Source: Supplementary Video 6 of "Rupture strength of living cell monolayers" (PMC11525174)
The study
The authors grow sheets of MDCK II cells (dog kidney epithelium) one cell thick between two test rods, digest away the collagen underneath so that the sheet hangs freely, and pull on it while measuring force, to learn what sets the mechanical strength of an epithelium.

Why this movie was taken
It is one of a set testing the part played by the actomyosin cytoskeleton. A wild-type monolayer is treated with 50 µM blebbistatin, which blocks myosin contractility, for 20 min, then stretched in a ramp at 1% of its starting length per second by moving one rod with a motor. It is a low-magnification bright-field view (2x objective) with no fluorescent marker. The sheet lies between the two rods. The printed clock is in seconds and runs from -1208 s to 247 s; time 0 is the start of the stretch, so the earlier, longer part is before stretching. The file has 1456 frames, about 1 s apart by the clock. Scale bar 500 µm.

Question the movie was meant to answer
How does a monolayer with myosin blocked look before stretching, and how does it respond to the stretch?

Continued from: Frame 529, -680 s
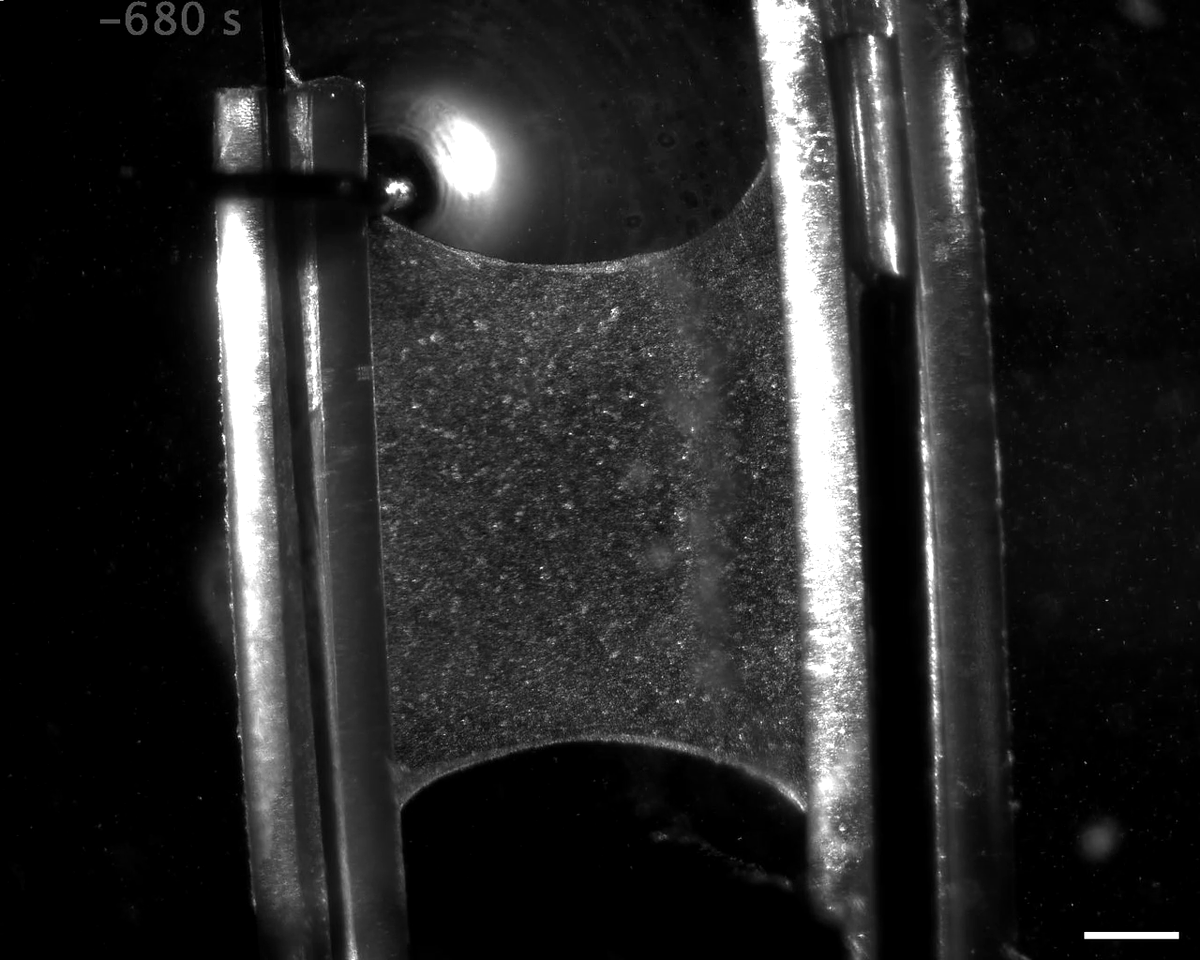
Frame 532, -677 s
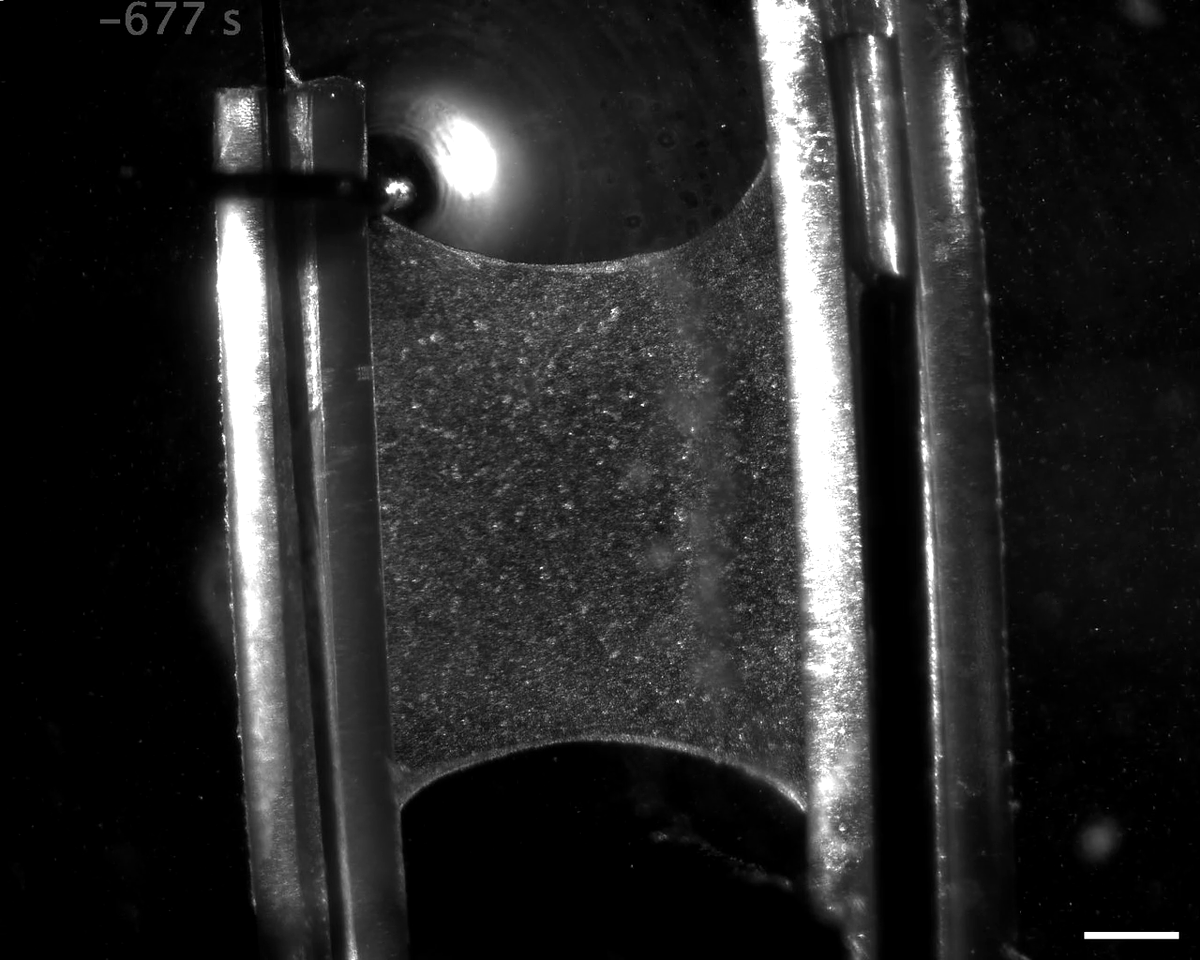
The monolayer did not visibly change over these 3 s, close to nine minutes into the recording. The cells along the upper free margin and beside the thicker rod keep their places, the bright cluster below that margin persists, and no gap opens between neighbours, so junctions and rod attachments still hold whatever tension the sheet carries.

The cells' scattering pattern is also nearly identical, which again places the drift seen earlier on a scale of minutes. Rapid surface blebbing or flickering large enough to alter the scattered light is not evident, although single cells are poorly resolved here. Blebbistatin has probably inhibited much of the myosin II by now, and a cortex with little motor activity might be expected to be quiet, but the sheet was just as still over 3 s near the start. Short-term stillness therefore cannot be taken as a sign of the drug's action.

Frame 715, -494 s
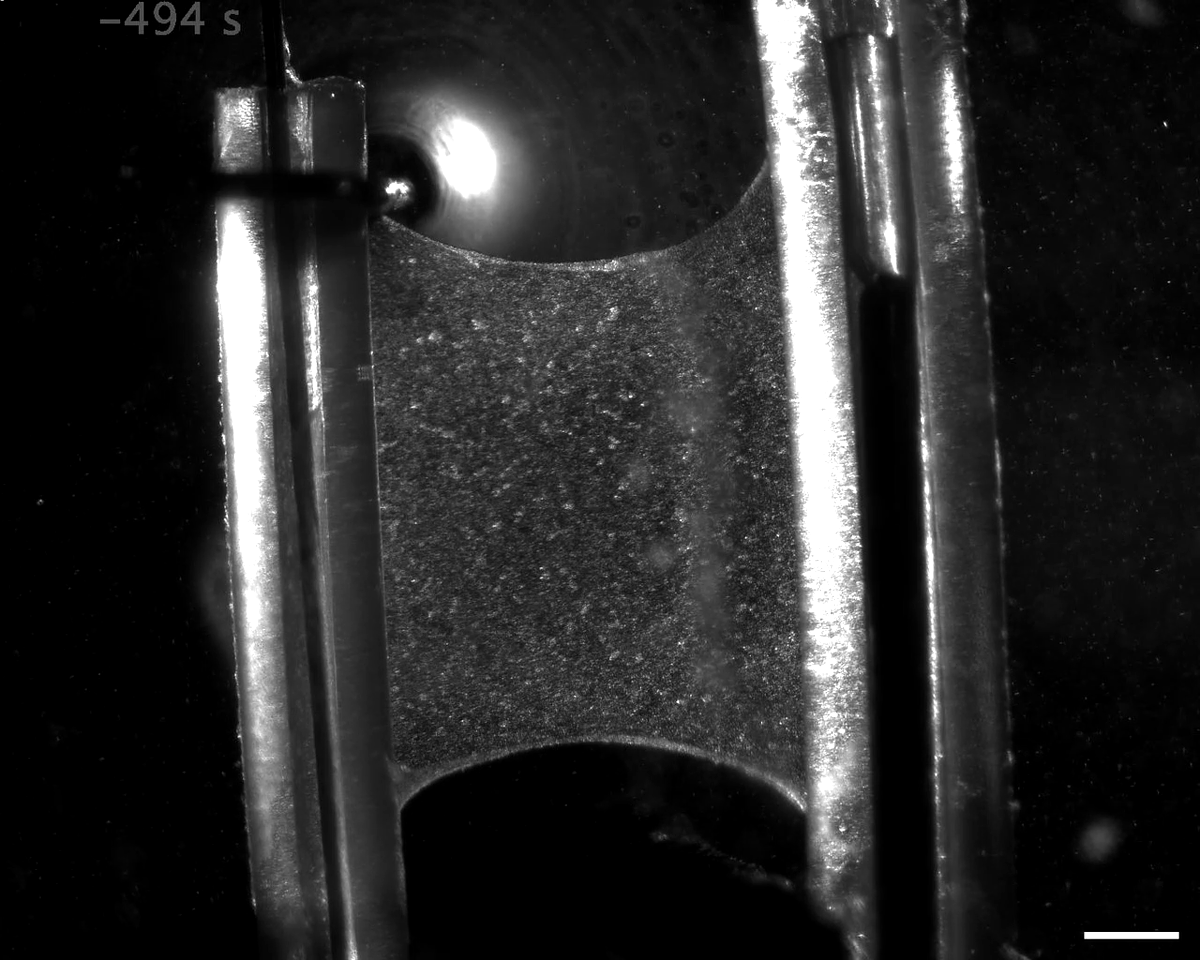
The monolayer keeps its continuity to almost twelve minutes of treatment while it goes on spreading sideways. The upper free margin eases outward by about 8 µm and the lower by about 5 µm in these three minutes, so the waist has widened by nearly 50 µm, or 2%, since the start. Each step is less than a cell width, but all are in the same direction while the rods stay still. Cells in the upper part now drift slightly toward the fixed rod, keeping their neighbours, so relaxation is not uniform over the sheet.

This continued widening gives no sign of a plateau. The sheet's inward pull is probably still falling as blebbistatin takes effect, or the tissue is creeping slowly under the tension that remains. The margins stay bowed inward, so some tension persists, although its source, remaining motors or passive actin, keratin and junctions, cannot be seen.

The scattering pattern turns over at much the same rate as before, so cell surfaces show no approach to a steady shape.

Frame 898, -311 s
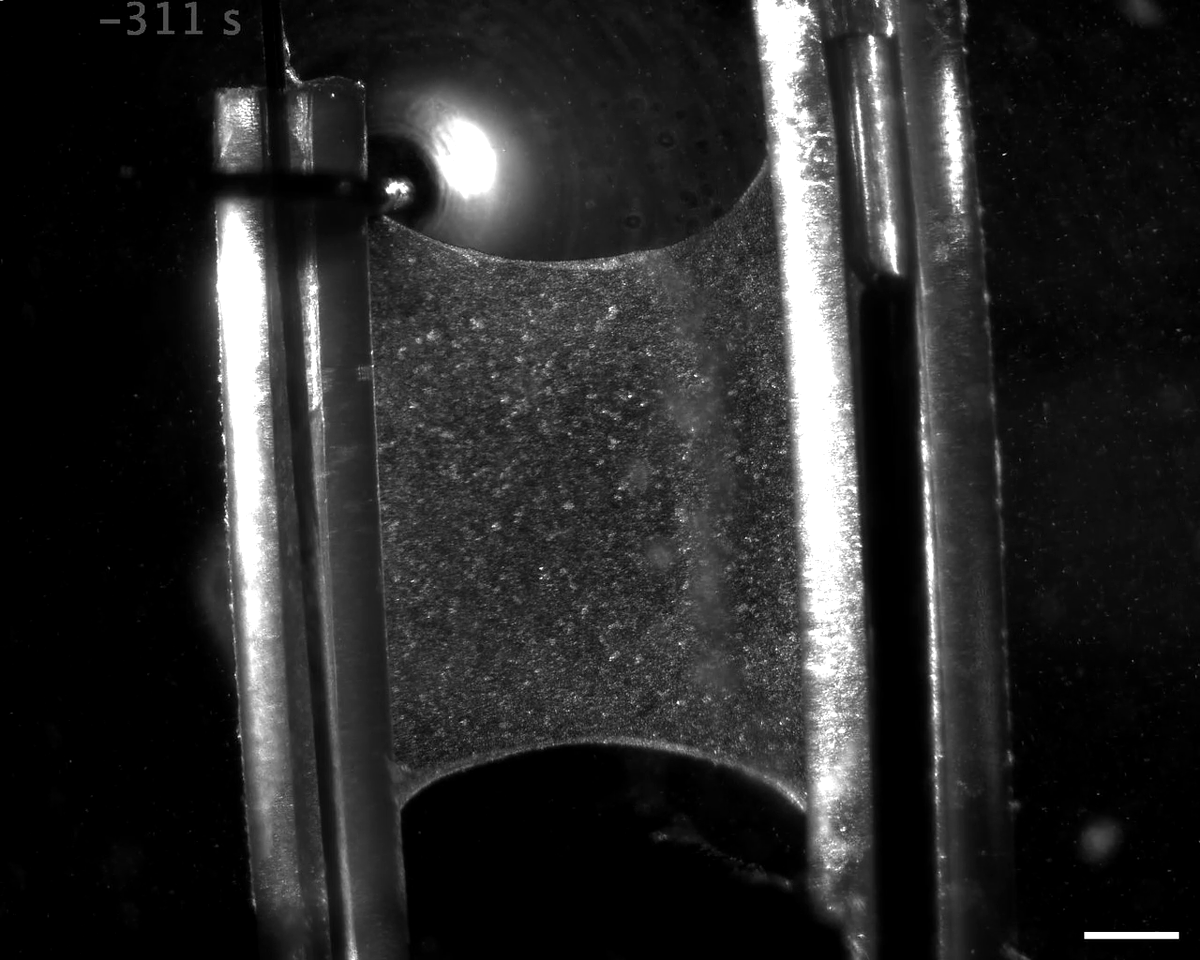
The monolayer remains whole after almost fifteen minutes of treatment and is measurably wider than when it started. Its free margins ease outward by a further 9 µm above and 6 µm below over these three minutes, so the waist has gained about 65 µm, or 2.5%, at a slowly rising rate of about 5 µm per minute. Cells of the upper third move with their margin and also shift several micrometres toward the fixed rod, while the bright cluster keeps its neighbours. The tissue itself is therefore spreading, not just its edge, and rod attachments still hold.

Falling contractile pull is the likeliest cause, since the rods fix the length and only the free sides can give. Flatter margins mean that tension across the sheet has fallen relative to tension along the edge. Passive creep could add to this.

The cells' scattering pattern keeps turning over gradually, at nearly the rate seen from the first minutes, which fits ordinary local surface activity and gives no separate evidence of blebbistatin's action.

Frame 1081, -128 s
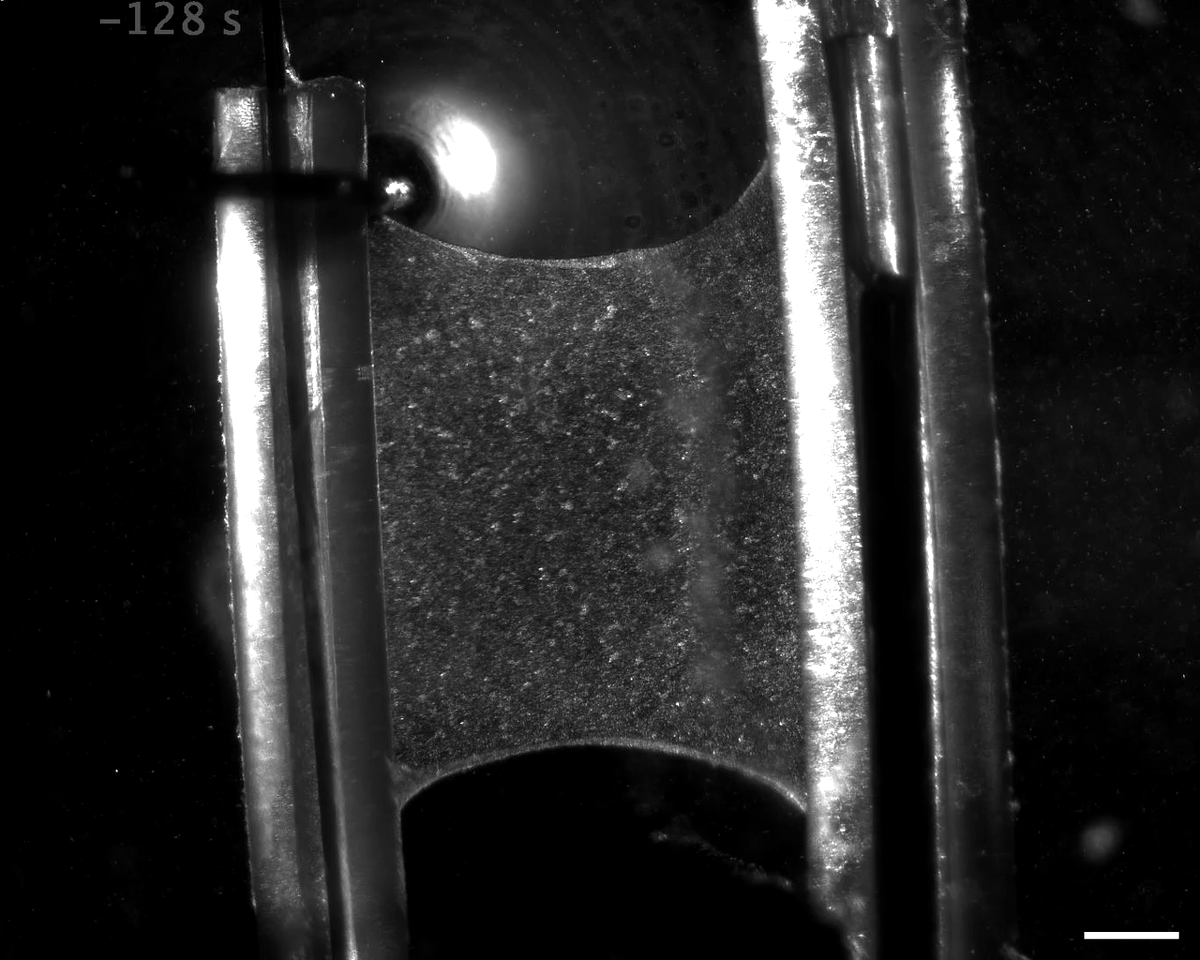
The monolayer reaches 18 minutes of treatment whole and still joined along both rods, and the slackening expected of a sheet losing its motors is now measurable. The free margins ease outward by about 10 µm above and 6 µm below in these three minutes, taking the waist about 80 µm, or 3%, beyond its starting width. Cells in the upper part move outward with the margin and toward the fixed rod, and those in the lower part move outward the other way, so the tissue is spreading sideways. The bright cluster and small points near the centre keep their neighbours, so cells are neither parting nor visibly trading places.

Blebbistatin has probably inhibited most of the accessible myosin II by now. Because the rods hold the length, lost contractility can appear mainly as wider cells and flatter margins rather than as loose folds. The margins are still bowed inward, so the sheet remains under some tension, which passive actin, keratin and junctions can probably sustain. The scattering pattern changes at nearly the earlier pace.

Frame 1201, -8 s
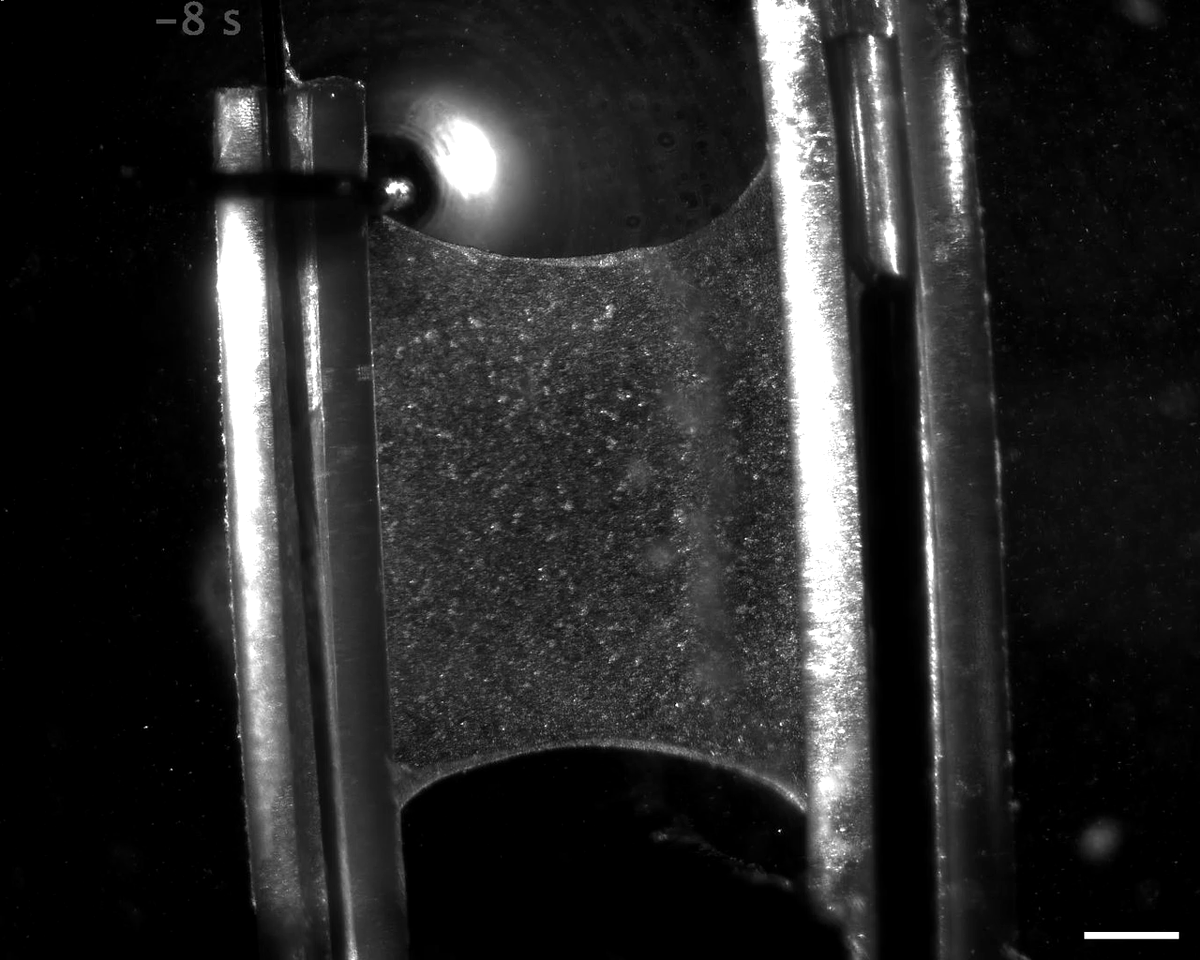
The monolayer completes its 20 min in blebbistatin as a continuous, still taut-looking sheet, eight seconds before the ramp, but wider than it began. Over these two minutes the free margins ease outward by another 6-7 µm each, the fastest spreading so far, and the waist ends about 95 µm, or 3.7%, wider than at the start. The bright cluster below the upper margin keeps its neighbours, and no cells part or peel from the rods.

At fixed length, then, the tissue relaxes sideways yet stays cohesive with myosin II probably largely inhibited, although the movie cannot confirm how complete the block is. This is the reference state for the stretch. At 1% per second, the roughly 2.2 mm sheet will lengthen by about 22 µm each second, on the order of a cell width. Cells will have to elongate, loading junctions, remaining actin and keratin. Keratin is thought to carry much of the load at high strain, so losing motors need not make this sheet weak. Junctions may suffer, however: in MDCK islands on a substrate, an hour in the same dose raised the share of ruptured contacts to about 40% (PMC13370384).

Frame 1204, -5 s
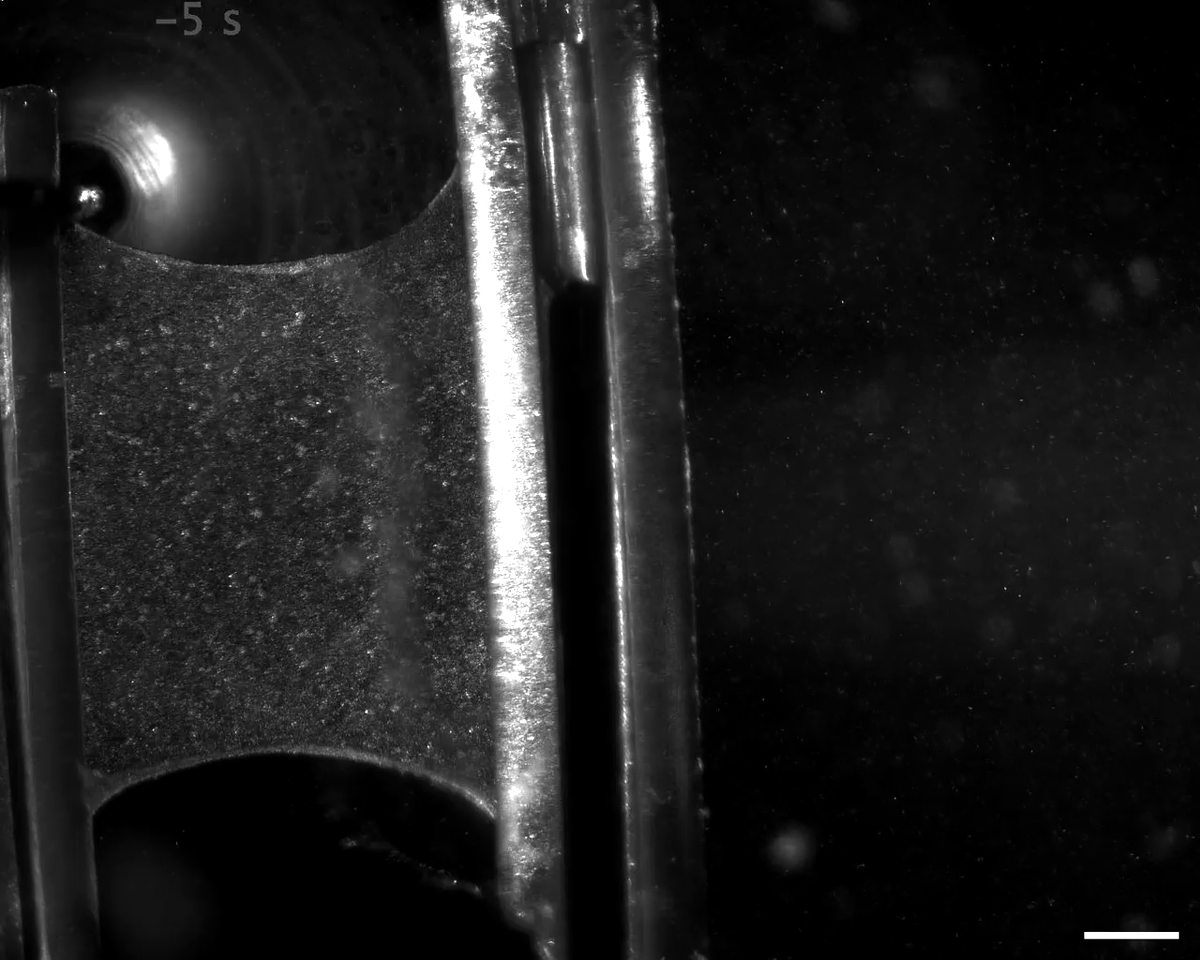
The monolayer was not stretched over these 3 s. It was moved together with both rods in the field of view, most likely to make room for the coming ramp. The distance between the rods stays at about 2.2 mm, both free margins keep the same inward bow and depth, and the bright cluster keeps its place below the upper margin. Neighbouring cells therefore experienced no resolvable strain, and junctions and rod attachments stayed intact through the repositioning.

Many cells scatter light slightly differently after the move, with specks looking dimmer and softer. Cell surfaces are unlikely to have remodelled together in 3 s, so this is probably a change in lighting angle or focus. It shows how sensitive the scattering is to geometry and why it is a poor readout of cortical tension. Rod separation, margin shape and the positions of landmark cells are the safer readouts for the stretch.

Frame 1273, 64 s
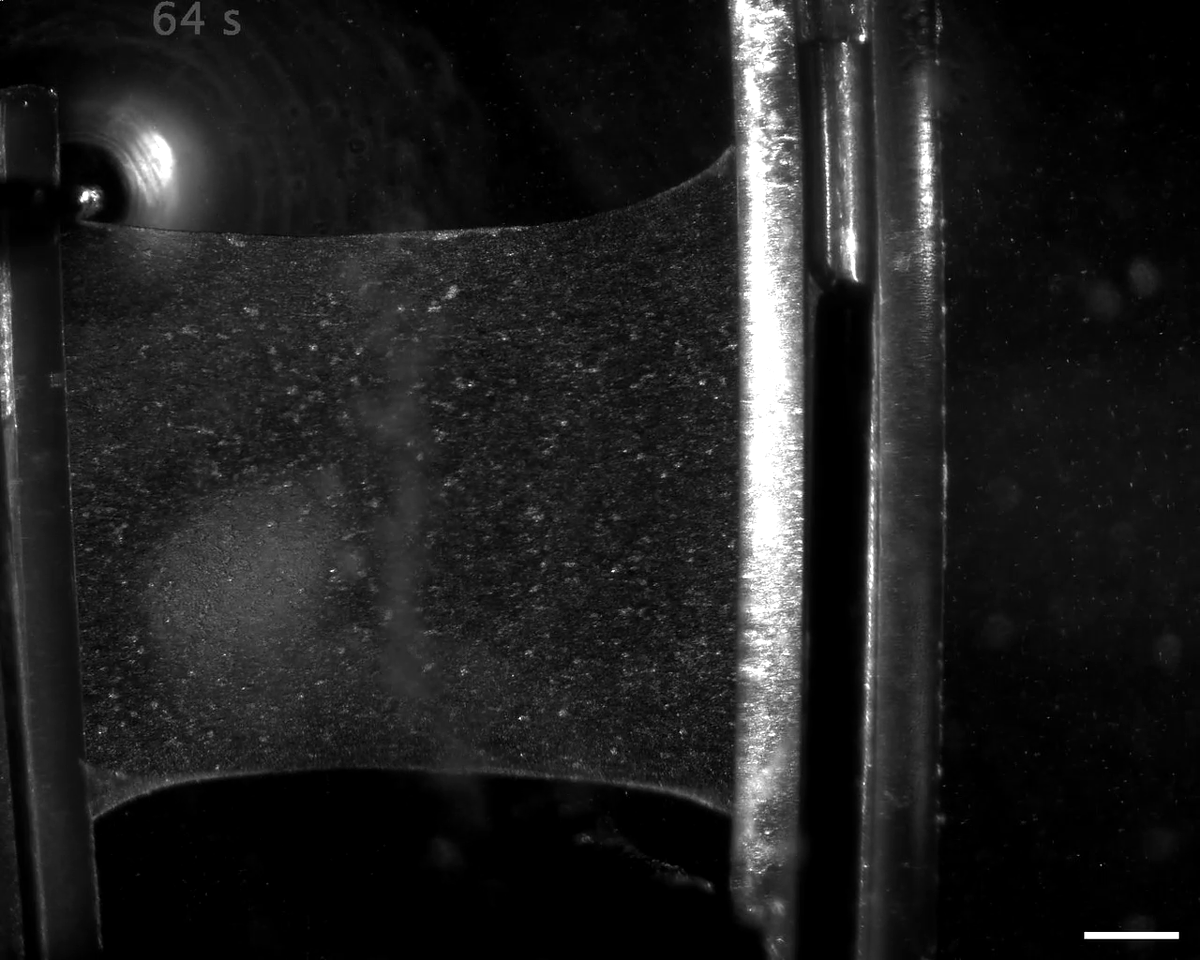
The blebbistatin-treated monolayer absorbs about 60% stretch without a visible hole, tear or peeling from the rods. The rods separate steadily from about 2.2 to 3.6 mm, and the cluster below the upper margin stays just over halfway between them, so strain is shared broadly rather than concentrated at one weak junction or rod attachment. The moving rod swings a little as it travels, so cells near the upper margin are stretched slightly more than those lower down, about 66% against 60%. The cells' grain becomes streaked along the pull, consistent with neighbours elongating together.

The free margins flatten, and the waist widens by roughly a tenth instead of narrowing. Rising tension along the pull probably outweighs the inward pull across the sheet and straightens its edges. The tissue's area therefore grows considerably, and cells probably thin to keep their volume, although thickness is not visible here.

With myosin probably blocked, junctions, actin and keratin evidently carry this load passively. Keratin is thought to contribute increasingly at large strain.

